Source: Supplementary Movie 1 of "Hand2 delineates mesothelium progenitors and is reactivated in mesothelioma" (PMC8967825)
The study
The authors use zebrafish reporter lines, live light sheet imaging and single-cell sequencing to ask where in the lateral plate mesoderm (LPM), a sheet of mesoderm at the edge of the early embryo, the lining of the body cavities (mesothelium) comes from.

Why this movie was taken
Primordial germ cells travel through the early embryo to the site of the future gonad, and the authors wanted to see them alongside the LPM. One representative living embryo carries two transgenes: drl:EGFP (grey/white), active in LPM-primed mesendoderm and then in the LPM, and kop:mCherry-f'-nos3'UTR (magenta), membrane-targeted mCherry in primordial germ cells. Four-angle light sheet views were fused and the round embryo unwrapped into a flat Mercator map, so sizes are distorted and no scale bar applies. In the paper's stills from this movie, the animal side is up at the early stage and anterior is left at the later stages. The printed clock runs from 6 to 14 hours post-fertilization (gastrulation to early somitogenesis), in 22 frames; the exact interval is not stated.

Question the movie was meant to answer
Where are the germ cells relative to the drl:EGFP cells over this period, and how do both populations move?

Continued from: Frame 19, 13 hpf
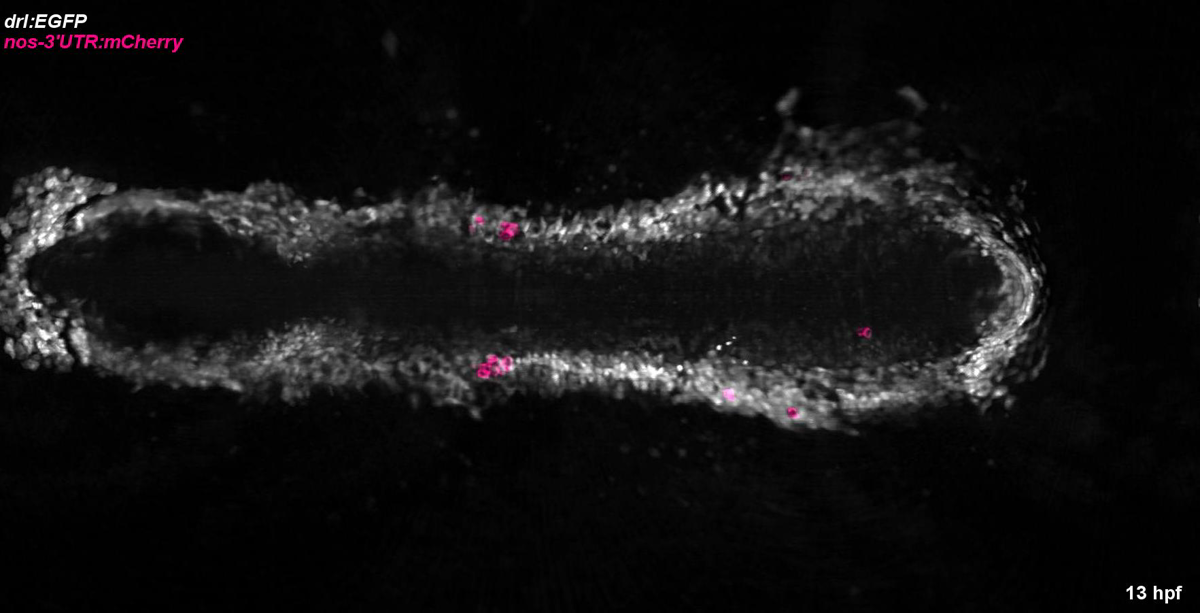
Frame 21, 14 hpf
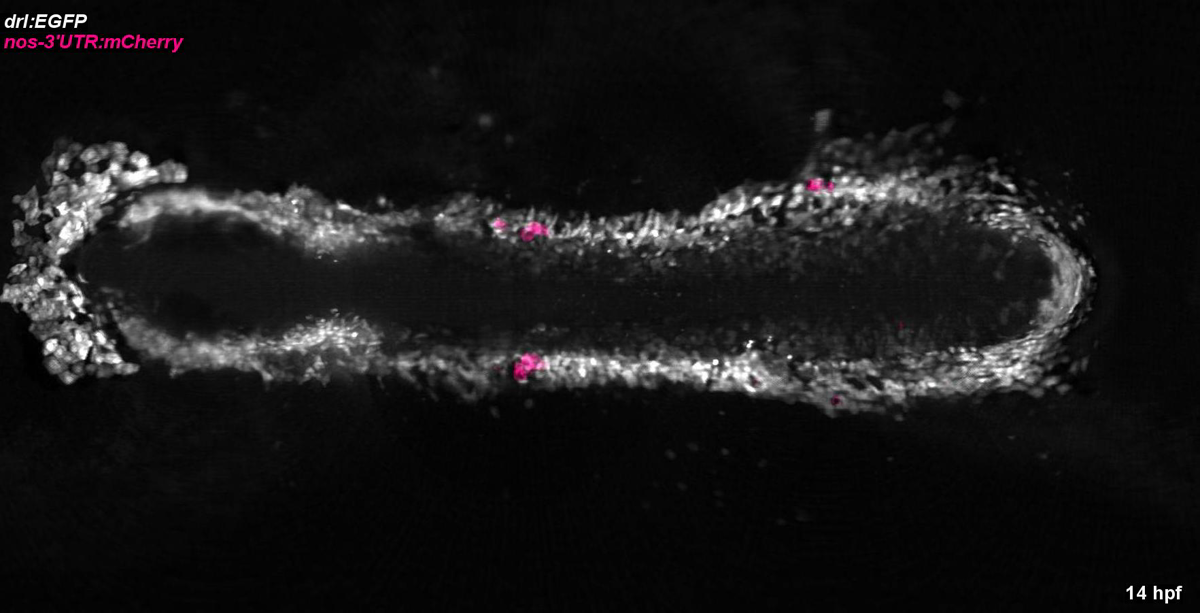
By early somitogenesis the main germ cells have settled at a stable axial level within the LPM, while stragglers remain behind. The two main clusters become more closely level, and the limbs beside them barely converge further, the angle between clusters staying near 40 degrees, though the posterior flanks still narrow. The head end, the clusters and the posterior arc all shift tailward, so about half of the arc's displacement is drift of the embryo in the map. The rest widens the gap behind the clusters, fitting further trunk extension; but the head end also moves closer to the clusters, so changing map distortion may contribute.

The posterior germ cells do not close the gap to the main clusters, although some hold their distance while the surrounding tissue stretches back. The pair in the broad flank brightens again, its two cells now side by side, supporting loss from the mapped depth rather than death. In the opposite limb both single cells dim, and each occupies a dark hole in the drl:EGFP tissue, as expected for a germ cell embedded among LPM cells without expressing drl.

Anteriorly, the crescent spreads sideways as distinct, rounded cells, possibly loosening and migrating, though map-edge distortion contributes.

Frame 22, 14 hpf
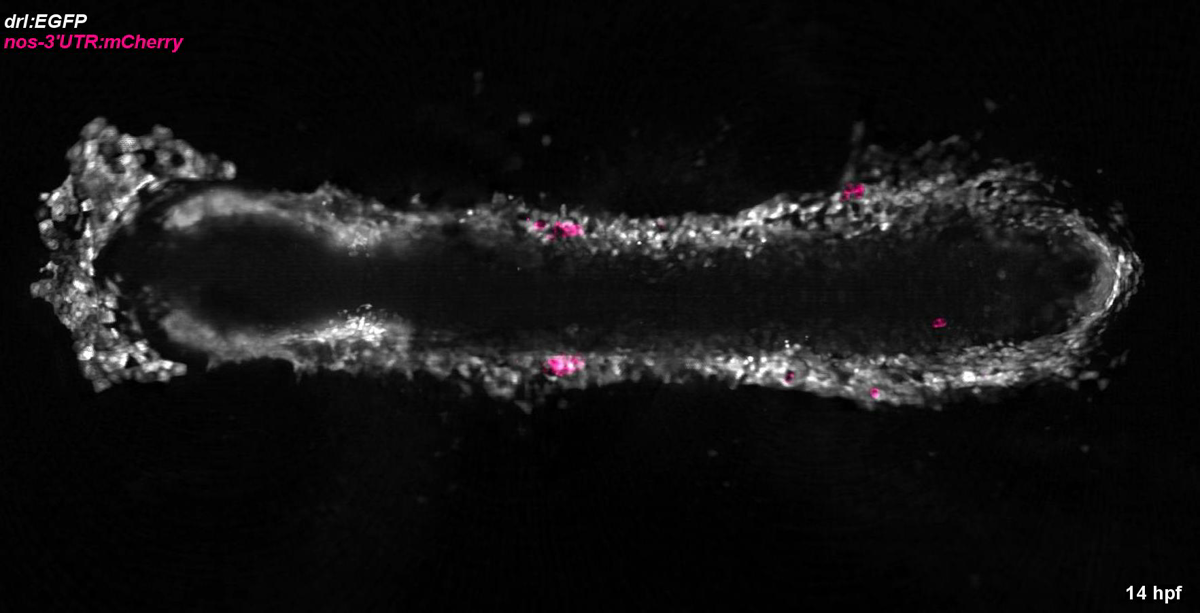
The germ cells have largely stopped changing position relative to the LPM. The main clusters, the posterior stragglers and the limbs all move tailward by a similar amount while the anterior end moves the same way, so this is mostly drift of the embryo in the map, with at most slight tail extension. The small anterior germ cell group keeps its distance from the main cluster of its limb within a few percent of a cluster-to-arc length, so there is no clear sign of it rejoining, and the posterior germ cells do not catch up. An interior germ cell that was barely visible brightens at the same place relative to the tissue, again pointing to depth rather than migration.

The anterior crescent broadens sideways, with gaps opening among its cells. These large, distinct cells lie across a dark gap from the finer-grained limbs, so they are probably not LPM but hatching gland precursors from the prechordal plate. In other zebrafish work, drl:EGFP marks the hatching gland as the most anterior structure ahead of the anterior LPM at a later stage (PMC4560818). Some early migrating myeloid cells could be mixed in; the reporter alone cannot separate them.

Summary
Mesoderm remodelling and germ cell motility together bring two populations of separate origin into the same place. At 6 hpf, germ cells were scattered around the marginal region among drl:EGFP mesendoderm. By 6–7 hpf the drl:EGFP cells condensed into one continuous marginal band. Large turns of the embryo in the map at 7–8 hpf made this band look like two facing limbs, then an arc and, by 9 hpf, a loop around the largely unlabelled interior. From 9 to 12 hpf both limbs converged about equally: the angle between the two main germ cell clusters, measured over the curved embryo, fell from about 81 to 44 degrees, then levelled near 40 by 14 hpf. The clusters moved with the LPM around them, so tissue transport probably dominated. A few posterior germ cells moved against or apart from nearby tissue, which suggests independent crawling; two in one flank closed up into a pair while two in the other limb separated. By 14 hpf the main clusters stayed in opposite limbs at matching levels while stragglers remained posteriorly and in the interior. Known Cxcl12–Cxcr4b guidance could position the clusters, but the movie does not show that signal.

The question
The movie answers this partly. Early germ cells share the marginal region with drl:EGFP cells without consistent association (6 hpf), then mostly border the band (7 hpf). From 9 hpf most lie in or at the inner edge of the LPM. The 10, 12 and 14 hpf frames show this clearly, with opposing clusters travelling inward with the limbs and stragglers remaining elsewhere. Much of the later common tailward movement is map drift. Early paths are uncertain because the embryo turns in the map by about 30 and then 45 degrees and cells enter and leave the mapped depth. The map also enlarges whatever lies near its edge, so the two main clusters are more alike in size than they look at 9–10 hpf. A flat map cannot show whether germ cells sit within, above or below the LPM, or which LPM cells they contact.

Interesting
The main clusters face each other at nearly the same axial level from about 10 hpf and hold it while stragglers lag. Local guidance or a physical barrier could stop them there; the levelling is clear, the cause uncertain. Tracking germ cells and nearby LPM nuclei in 3D, with and without Cxcr4b, would separate crawling from transport.

Single posterior germ cells occupy dark holes in the drl:EGFP tissue (12 and 14 hpf). They are probably embedded among LPM cells, which might enclose them or simply make room. I am moderately confident; high-resolution optical sections with an LPM membrane marker would test it.

By 14 hpf, the anterior crescent becomes a spreading patch of large, distinct cells, while bright paired patches lie along the inner edges of the anterior limbs behind it. The crescent is probably hatching gland, which drl:EGFP is known to mark in front of the anterior LPM (PMC4560818), perhaps with some early myeloid cells; the patches could be LPM organ precursors or retained endodermal signal. Photoconversion tracing and staining for *ctslb*, *spi1b*, *hand2* and *sox17* would help.

